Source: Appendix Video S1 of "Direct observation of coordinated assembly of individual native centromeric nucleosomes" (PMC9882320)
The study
The authors fix single centromere DNA molecules sparsely to a coverslip, add whole-cell extract from Saccharomyces cerevisiae arrested in mitosis with benomyl, and use TIRF microscopy to follow single fluorescent kinetochore proteins on the DNA. No living cells are filmed.

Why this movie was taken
It is an example of two proteins followed together at one DNA. Left panel: dye-labelled CEN3 DNA (far red, 647 nm channel), with the DNA of interest at the centre. Middle: Cse4-GFP (488 nm), the yeast CENP-A histone. Right: Ndc10-mCherry (568 nm), part of the centromere-binding CBF3 complex. All panels are greyscale. Proteins were imaged every 5 s and DNA every 60 s, for 45 min; the printed clock runs from 00:00 to 45:00 min:sec. Scale bar 3 µm.

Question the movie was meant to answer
When, and for how long, is signal from each protein present at the position of the central DNA, and how do the two timings compare?

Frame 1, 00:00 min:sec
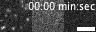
Each centromere DNA molecule here is a bare template on which yeast extract can begin to build a kinetochore. In budding yeast, about 125 bp of CEN DNA specifies the site. The CBF3 complex, which contains Ndc10, recognises the CDEIII element, and Cse4 replaces H3 in the single centromeric nucleosome wrapped over the AT-rich CDEII. Other work shows that Cse4 needs CBF3 and its chaperone Scm3 for deposition, and that a transient encounter differs from a stable nucleosome. The extract comes from benomyl-arrested mitotic cells, so it supplies these factors and mitotic kinase activity without a living cell around them. The experiment asks when Cse4-GFP and Ndc10-mCherry each arrive on one DNA, how long each stays, and whether their residences overlap.

At time zero, several CEN3 molecules are tethered as separate spots, including a modest one at the centre. At the matching position neither Cse4 nor Ndc10 forms a spot above background, so this centromere appears unoccupied by labelled protein. The Cse4 channel has a higher diffuse haze than the Ndc10 channel, probably from unbound Cse4-GFP and extract autofluorescence. Unlabelled or photobleached protein would be invisible, so an empty position does not prove that the DNA is bare.

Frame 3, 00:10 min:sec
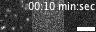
The centromere still carries no detectable Cse4 or Ndc10 after 10 s. Neither protein forms a spot at the position of the central DNA in any of the three time points, and the grain in the Cse4 channel reshuffles from one to the next, as expected from noise over unbound, rapidly diffusing Cse4-GFP rather than from a molecule held on DNA.

This tells us only that no labelled protein stayed long enough to register. Encounters much shorter than the 5 s sampling interval could have been missed, and CBF3 and Cse4 with its chaperone may be colliding with the DNA without being retained. The unchanged CEN3 spots add nothing about tether stability yet, because DNA is imaged only once a minute and this is probably the same DNA image carried forward.

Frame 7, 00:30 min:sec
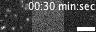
The centromere still holds no detectable Cse4 or Ndc10 at 30 s. Across the four new time points neither protein forms a spot at the central DNA that persists from one 5 s sample to the next. Most brighter grains in the Cse4 channel come and go as background flicker. One place is different: about 0.7 µm from the central DNA, where no CEN3 spot is visible, a weak Cse4 signal recurs and stands out once the first 30 s are averaged. It is probably Cse4-GFP stuck to the surface or held on undyed DNA, so it should not be counted as centromere binding.

Retained binding is therefore not immediate on this molecule, although 30 s of a 45 min record is too short to say what limits it. The wait could reflect a low concentration of active, labelled CBF3 or of Cse4 with its chaperone, or encounters that fail to lock onto the DNA. Because both proteins are still missing, their order of arrival remains open. The CEN3 spots are unchanged, as expected before the next DNA image is due.

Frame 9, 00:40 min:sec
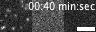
The central centromere has still not retained detectable Cse4 or Ndc10 by 40 s. Neither protein forms a spot there in the two new samples, and the system did not visibly change. One slightly brighter grain appears in the Cse4 channel at 40 s, near but not squarely on the position of a neighbouring CEN3 molecule. It is present in only one sample and is comparable to the surrounding flicker, so it does not count as binding.

The Ndc10 channel is the more informative blank, because its background is lower and a bound, fluorescent Ndc10 should stand out more easily there. Its absence suggests that labelled CBF3 has not yet settled on this DNA, although an immature or bleached mCherry would escape notice. If Cse4 deposition depends on CBF3, as other work indicates, this centromere is probably still waiting at that earlier step.

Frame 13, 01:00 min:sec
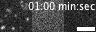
The central centromere remains without detectable Cse4 or Ndc10 through the first minute, but its DNA is now confirmed to be still there. The first fresh CEN3 image, at 01:00, shows the central molecule and its main neighbours at the same positions, after an image that was identical from 00:40 to 00:55. This supports the earlier guess that the DNA picture is carried forward between acquisitions. The tether has therefore held in extract for a minute, so the empty protein channels reflect a lack of retained labelled protein, not loss of the template. Small brightness differences among the weaker DNA spots are within what noise between two exposures could produce.

In the Ndc10 channel, a very faint patch appears at 01:00 close to the brightest neighbouring CEN3 molecule. It could be CBF3 beginning to engage that DNA, but one sample near background cannot establish binding; persistence in the next samples would be needed.

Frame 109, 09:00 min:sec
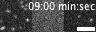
The central centromere has acquired CBF3 and then received a first, short Cse4 visit. Ndc10 is absent there until 06:45, appears at 06:50 and stays through 09:00, dimmer from about 07:10 to 08:00 and stronger again after 08:05. More than two minutes of signal at one place means retention, probably CBF3 on its CDEIII element. The dimmer spell could be blinking, or one of the two Ndc10 copies in the complex going dark.

Cse4 joins about 45 s after Ndc10. Single samples are close to the haze, but their average shows a compact spot on the central DNA from about 07:35 to 09:00, roughly 85 s. Labelled CBF3 was therefore in place first, as expected if it recruits Cse4 through the chaperone Scm3, which Ndc10 is known to bind (PMC6077249). The movie cannot show Scm3 or whether this Cse4 had begun to form a nucleosome.

The brightest neighbouring CEN3 molecule follows the same order: Ndc10 rises clearly from about 05:20, and Cse4 is present from about 07:30 through 09:00. The stationary Cse4 signal away from visible DNA ends at about 06:25, before either centromere receives Cse4.

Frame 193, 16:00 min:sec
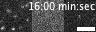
CBF3 stays on the central centromere while Cse4 leaves it. Ndc10 remains above background in nearly every sample from 09:00 to 16:00, fading to about a third of its peak around 12:35 to 13:30, surging at 13:35 to 13:50 and weakening again from 14:35 to 15:40. Only brief single-sample lows occur, including 15:00. This suggests one long occupancy with a variable number of bright Ndc10 copies; rapid exchange of CBF3 or mCherry blinking would look the same.

Cse4 drops close to background after 09:00 and shows no clear spot until 15:45. For almost seven minutes detectable CBF3 therefore sits on this DNA without detectably retaining Cse4, so CBF3 alone is not enough to hold it; a bleached Cse4-GFP remains possible. From 15:50 Cse4 starts to recur at the centre, but three samples are too few to call it retention.

The brightest neighbour loses about half its DNA signal in the 15:00 image, and its Ndc10 falls sharply between 14:55 and 15:00, while the central DNA does not dim. That spot may have held two CEN3 molecules, one of which left with its CBF3; separate dye bleaching and Ndc10 loss could also explain it.

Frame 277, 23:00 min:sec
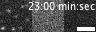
The central centromere now holds Cse4 and CBF3 together, so this is the first sustained Cse4 deposition in the record. The Cse4 that reappeared at 15:50 is still there at 23:00, about seven minutes later, and its averaged signal forms a compact spot on the central DNA. This is about five times the earlier 85 s visit. It fits stable incorporation, probably into the centromeric nucleosome, although fluorescence cannot show DNA wrapping or separate one lasting molecule from rapid exchange. In the same assay, other work reports median Cse4 residences of only about two minutes (PMC11876619), so this is a long one.

Ndc10 accompanies it throughout, strongest at about 18:20 to 19:10 and 21:25 to 22:25, then declining to about a third by 23:00. Because Cse4 does not fall with it, the Ndc10 decline is not DNA loss or a shared focus change. Blinking, bleaching of one of the two Ndc10 copies, or CBF3 exchange are all possible. The DNA itself is still tethered at 23:00.

The neighbour behaves differently: it keeps Cse4 from about 15:45 only to 18:50, then loses it. Cse4 therefore does not stabilise on every template it reaches.

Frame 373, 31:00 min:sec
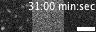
Cse4 remains on the central centromere at 31:00, about 15 minutes after it settled, so the deposit has outlasted many fluctuations in CBF3. Its averaged signal is slightly lower than before 23:00 and dips briefly near 27:00 and 30:05, but recovers each time. Short exchanges or GFP blinking could cause such dips; a lasting loss did not occur.

Ndc10 also stays, in a more uneven way. It flares around 24:10, 24:40 and 25:30 to 26:10, weakens towards 30:05, and returns from 30:10 before fading again at 31:00. The flares and dips fit one or two fluorescent Ndc10 copies blinking or exchanging on a site that CBF3 keeps occupying. Cse4 does not follow these changes, which suggests that it no longer depends on how much labelled Ndc10 is present at each moment.

The central DNA is still tethered at 31:00. One neighbouring CEN3 molecule, bright at 23:00, falls to about half at 30:00 and is undetectable at 31:00, through either stepwise dye bleaching or detachment. A brighter CEN3 spot at the edge of the field has a Cse4 visit of about a minute, from 26:15 to 27:20, without a matching Ndc10 signal.

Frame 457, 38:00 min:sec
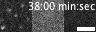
The central centromere keeps Cse4 while its Ndc10 signal fades, so the two proteins no longer share the same timing. Ndc10 blinks out for about 20 s near 32:00, returns strongly until 33:30, then weakens, and from 35:35 is near background in most samples. In the last minute only a faint, intermittent trace remains, clearest from 37:00 to 37:30. Cse4 persists from 31:00 through 38:00, with just one short dip near 31:30, so it has now stayed for about 22 minutes.

Either CBF3 has largely left a Cse4 particle that no longer needs it, or CBF3 is still bound with its mCherry mostly dark. The second reading is a serious one after half an hour of illumination, and the movie cannot separate them. Template loss is excluded, because the central CEN3 molecule and its Cse4 are both present at 38:00, and a shared focus change would have dimmed Cse4 too.

A bright CEN3 spot at the edge of the field also carries Cse4, on or within about 0.1 µm of the DNA, from about 35:25 to the end of this interval, with no Ndc10 detected there. Cse4 can therefore be held for more than two minutes without visible Ndc10, though surface sticking beside the DNA is possible.

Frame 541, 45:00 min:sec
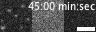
The central centromere ends the record still carrying Cse4, while CBF3 comes and goes. Cse4 stays at a similar level from 38:00 to 45:00, so its residence since 15:50 is at least 29 minutes and is cut off by the end of the recording rather than by dissociation. Its CEN3 DNA is dim at 44:00 but clear again at 45:00, so the template is still tethered.

Ndc10 is scarce until 39:50, recovers to about half its earlier level from 39:55 to 44:05, and is mostly indistinguishable from background after that. Permanent bleaching of a single bound CBF3 cannot explain the recovery. A fresh CBF3 binding to the Cse4-occupied centromere would, and so would recovery from a long mCherry dark state. The late blank may again be release or darkness. Cse4 does not change when Ndc10 returns or fades.

The neighbour beside it shows the opposite combination. Its DNA, weak at 38:00, is distinct at 44:00 and 45:00, and it holds Ndc10 in most of the time from 38:35 onward without a Cse4 signal. CBF3 can therefore be present on one template without Cse4, while Cse4 outlasts detectable Ndc10 on another.

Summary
In budding yeast, CBF3, which contains Ndc10, recognises centromere DNA and recruits Cse4 through the chaperone Scm3 (PMC6077249). Here extract supplied these factors to a single tethered CEN3 molecule.

The central centromere stayed without either protein until 06:45. CBF3 engaged at 06:50, shown by Ndc10. Cse4 joined at about 07:35 and left after 09:00, while Ndc10 remained. For almost seven minutes CBF3 stayed without a clear Cse4 spot. Cse4 returned at about 15:50 and persisted to the end at 45:00, the stable deposition of this record. Ndc10 fluctuated but was nearly continuous until 35:30, was weak until 39:50, recovered to about half level until 44:05, and was close to background afterwards.

The DNA was still present at 45:00, so template loss explains none of this. Cse4 is faint in each 5 s sample and becomes clear only when samples are averaged over about 30 s.

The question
Ndc10 arrives first, at 06:50, and is present to about 35:30 (nearly 29 min) with no blank longer than about 30 s, then again from 39:55 to 44:05. Dark mCherry can mimic release, so these are times of visible label, and continuous signal may hide exchange.

Cse4 has two residences: a visit of about 1.5 min (07:35 to 09:00, edges uncertain by 10 to 15 s) and one of at least 29 min (15:50 to 45:00), cut off by the end of filming. Brief dips near 27:00, 30:05 and 31:30 leave short exchanges possible.

Ndc10 therefore leads the first Cse4 by about 45 s and the stable Cse4 by about 9 min. The two overlap through the first visit and for about 20 min of the second, and Cse4 then outlasts the nearly continuous Ndc10 signal. This order agrees with the legend of Video S1, Ndc10 preceding stable Cse4.

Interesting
1. CBF3 alone did not retain Cse4: the first Cse4 left while Ndc10 stayed, and about seven minutes passed before stable deposition. A further factor may be limiting; other work points to Scm3 and Okp1/Ame1 as stabilisers (PMC11876619). Confidence is moderate, from one DNA and dim GFP. Test: image Scm3 with Cse4 and compare the first and second visits.

2. Cse4 remained steady while Ndc10 faded after 35:30, returned and faded again. A mature Cse4 particle may not need continuous CBF3. Confidence is low to moderate, because bound CBF3 with dark mCherry would look the same. Test: lower the illumination dose, or add unlabelled competitor CEN DNA after Cse4 has settled.

3. Templates differ. At 09:00 Ndc10 marks the central DNA and one neighbour but not several other unobstructed CEN3 molecules, and the neighbour's Cse4 visits (07:30 to 09:10 and 15:45 to 18:50) never became lasting. Some templates may be damaged or lack a limiting factor. Confidence is moderate. Test: score many DNAs, including CDEIII mutants.

4. The diffuse Cse4-channel signal rises by about a fifth from start to end, while the other two backgrounds stay level. Cse4-GFP may be accumulating nonspecifically on the surface; autofluorescent extract is an alternative. Confidence in the rise is high, in its cause low. Test: untagged extract and DNA-free surfaces.

